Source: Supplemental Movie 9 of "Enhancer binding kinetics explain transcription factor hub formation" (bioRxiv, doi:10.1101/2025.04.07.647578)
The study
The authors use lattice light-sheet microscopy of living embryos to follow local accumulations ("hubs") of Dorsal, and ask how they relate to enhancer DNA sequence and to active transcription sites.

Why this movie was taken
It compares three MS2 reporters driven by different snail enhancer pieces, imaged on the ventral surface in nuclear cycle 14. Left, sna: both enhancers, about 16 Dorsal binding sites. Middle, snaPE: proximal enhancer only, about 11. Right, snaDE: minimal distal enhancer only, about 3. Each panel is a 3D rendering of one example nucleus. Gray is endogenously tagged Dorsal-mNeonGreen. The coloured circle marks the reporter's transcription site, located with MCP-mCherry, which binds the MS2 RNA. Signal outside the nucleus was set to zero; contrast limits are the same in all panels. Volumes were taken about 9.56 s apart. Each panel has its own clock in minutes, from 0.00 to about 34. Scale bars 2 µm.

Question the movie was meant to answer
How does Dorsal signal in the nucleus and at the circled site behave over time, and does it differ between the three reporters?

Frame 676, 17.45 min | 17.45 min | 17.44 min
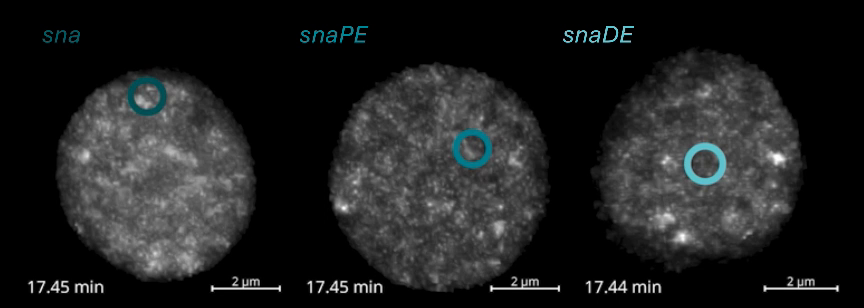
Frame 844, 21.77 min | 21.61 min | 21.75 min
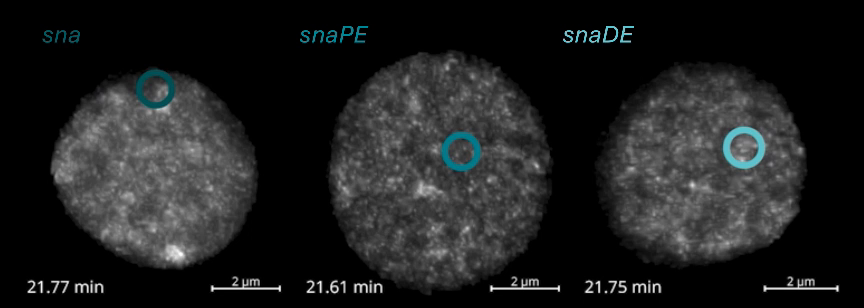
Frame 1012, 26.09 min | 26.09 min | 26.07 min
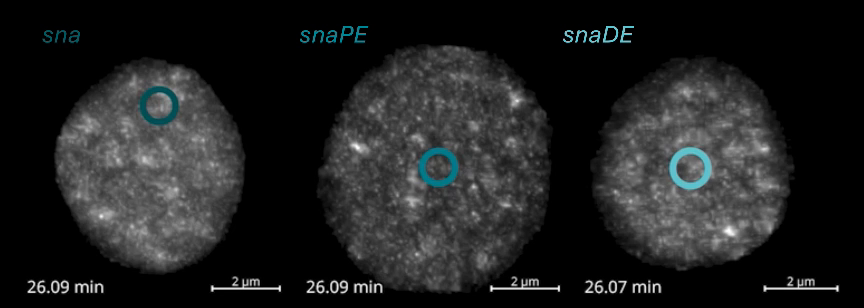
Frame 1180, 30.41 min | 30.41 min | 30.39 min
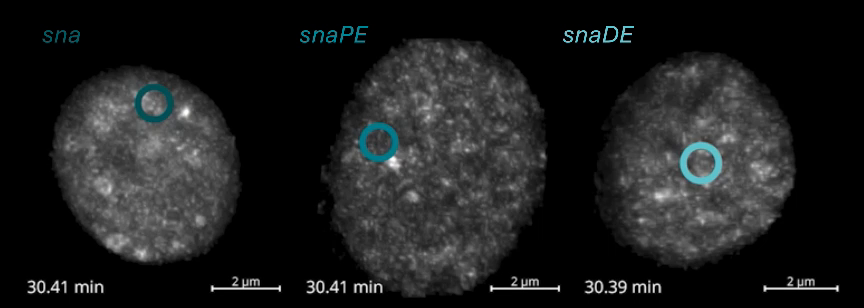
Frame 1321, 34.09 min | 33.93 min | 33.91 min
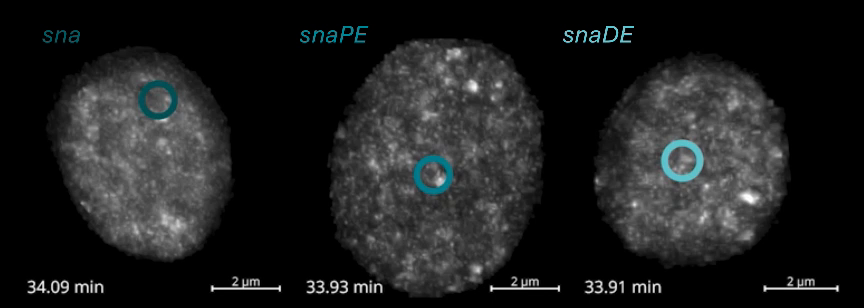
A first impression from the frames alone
The active snaPE locus moves almost 2 µm and meets a Dorsal cluster that was already there. Seen: a bright cluster near the same place at 30.09, 31.05, 32.01 and 32.97 min stays roughly fixed while the circled site travels from near the edge to the centre, until Dorsal lies inside the circle at 33.77 to 33.93 min. Separation falls from about 2.3 µm to under 0.2 µm in projection. Inference: an active gene could join an existing hub instead of nucleating one, a different route to enrichment. If a rigid rotation at constant depth caused it, other features should move coherently.

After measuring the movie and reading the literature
Gene's glide to Dorsal cluster is probably interpolated
In one fly nucleus a circled gene seems to glide 2 µm to a waiting cluster of the activator Dorsal, but for most of the trip the circle moves far more smoothly than before and may be a position that the authors' software filled in between bursts of gene activity.

Two tests the claim needs cannot be run: Movie 9 hides MCP, so detected positions cannot be told from filled-in ones, and it is a projection, so contact in depth is unseen. Everything below concerns one nucleus and one approach.

The question is whether the snaPE gene travels to a Dorsal hub that already exists. On screen it does. The circle moves 2.1 µm inward between 31 and 33.8 min, and its projected distance to a bright central cluster falls from 2.33 to 0.23 µm. The cluster predates the meeting, but it drifts 0.76 µm and is missed in 8 of 28 volumes, including three of the last six.

The circle is not necessarily the gene. Its median jitter drops from 0.33 µm before 26 min to about 0.1 µm until 32.9 min. The smooth stretch is 42 volumes long at a 0.18 µm cutoff, five times the shuffled limit, though it breaks into runs of 7-9 at stricter cutoffs. The outward half of the excursion is a constant-speed straight line (R2 0.998 and 0.995). The Methods say that positions are interpolated between bursts, and the authors warn that this can create false hub calls. That this happened here is my inference.

The control is partial. In Movie 6, which shows MCP, the circle is drawn with no visible spot and jitters less then (0.15 versus 0.34 µm, p=1.5e-6). But its dark circle hovers in place, and it has no long smooth run (8 against a limit of 7). Long runs occur in 4 of 11 nuclei tested. The return leg, the actual approach, is smooth but curved (y R2 0.65). I therefore hold interpolation at 75% for the outward leg and 55% for most of the return.

At the end, 2 of 6 volumes have a bright peak within 0.4 µm of the circle, against 3% for random places, and frame 1309 has the most Dorsal inside the circle of 194 volumes. That favours some real proximity in projection, but the window was chosen for the contact. Approaches of this kind number 3 over six panels, against about 3.3 expected from time-shifted circles. In-plane rotation does not fit the radial path; rolling was not tested.

No figure opened plots this episode. Transient encounters of hubs with active loci are known for Zelda and Bicoid (PMC6307861). What remains new is only a caution about this glide. The original volumes with MCP, limited to detected positions, would settle it.

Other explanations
These are not exclusive.
1. Chance overlap when tracking resumes (50% contributor). FOR: 1 approach event here, time-shifted circles give mean 0.21, max 2; summed over six panels 3 real events versus about 3.3 expected. AGAINST: 2 of the last 6 volumes are <0.4 µm from a bright peak, versus 3% of random places, and 1309 is the brightest of 194; but n=6 and the window was chosen for the contact. The panel itself is above its own null mean (1 versus 0.21).
2. Real locus travel to the hub (15%). FOR: the site ends beside a bright cluster; the return leg is curved, as a true path could be. AGAINST: needs jitter to fall for 42 volumes and the cluster drifts and is often missed.
3. Rotation. In-plane rotation under 5%: distance to nuclear centre falls from about 69 px to about 19 px, impossible for rotation about that centre. Rolling of the nucleus (15% contributor) would look radial and is UNTESTED: texture registration was not done. The cluster drifts up-right while the circle goes down-right, which does not support one in-plane rigid shift.
4. Depth superposition (40% contributor): UNTESTABLE in a projection.

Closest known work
Nearest: source preprint 10.1101/2025.04.07.647578 (opened), same data, states the interpolation and its risk; does not discuss this episode. What is left as new: only the remark that this glide in Movie 9 probably falls under that caveat.
PMC13651869 (published version, passages opened): same rule and warning.
PMC12026892 (version 1, passages opened): hub arrival times relative to bursts, with interpolation; no locus tracked into a hub.
PMC6307861 (Mir 2018, passages opened): Zelda and Bicoid hubs visit active hb transiently by stochastic encounters; same encounter idea, other factors, no 2 µm locus travel in the passages read.
PMC6650246 (abstract only): active svb enhancers colocalize; not a tracked approach.

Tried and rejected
Duplicate display frames were removed: 213 distinct volumes from 441 kept. A fully detected track was doubted on smoothness, but that depends on cutoff: the long run exists at 0.18-0.24 µm and breaks up at 0.14 or below. Movie 6 mid-contrast bin (1.6-2, n=10) was not monotonic (8.1 px), and its dark start (22 volumes, 0.23 µm) is rougher than its dark end (0.15 µm), so roughness cannot label single volumes. Movie 5: hb(v) has an 84-long smooth run against a limit of 23, the other three do not (5 vs 4, 4 vs 4, 8 vs 7); MCP is hidden there, so cause unknown. The smooth stretch has no deficit of Dorsal inside the circle (1.17 vs 1.18), so interior Dorsal does not support the circle having lost the gene. Approach counts show no excess.

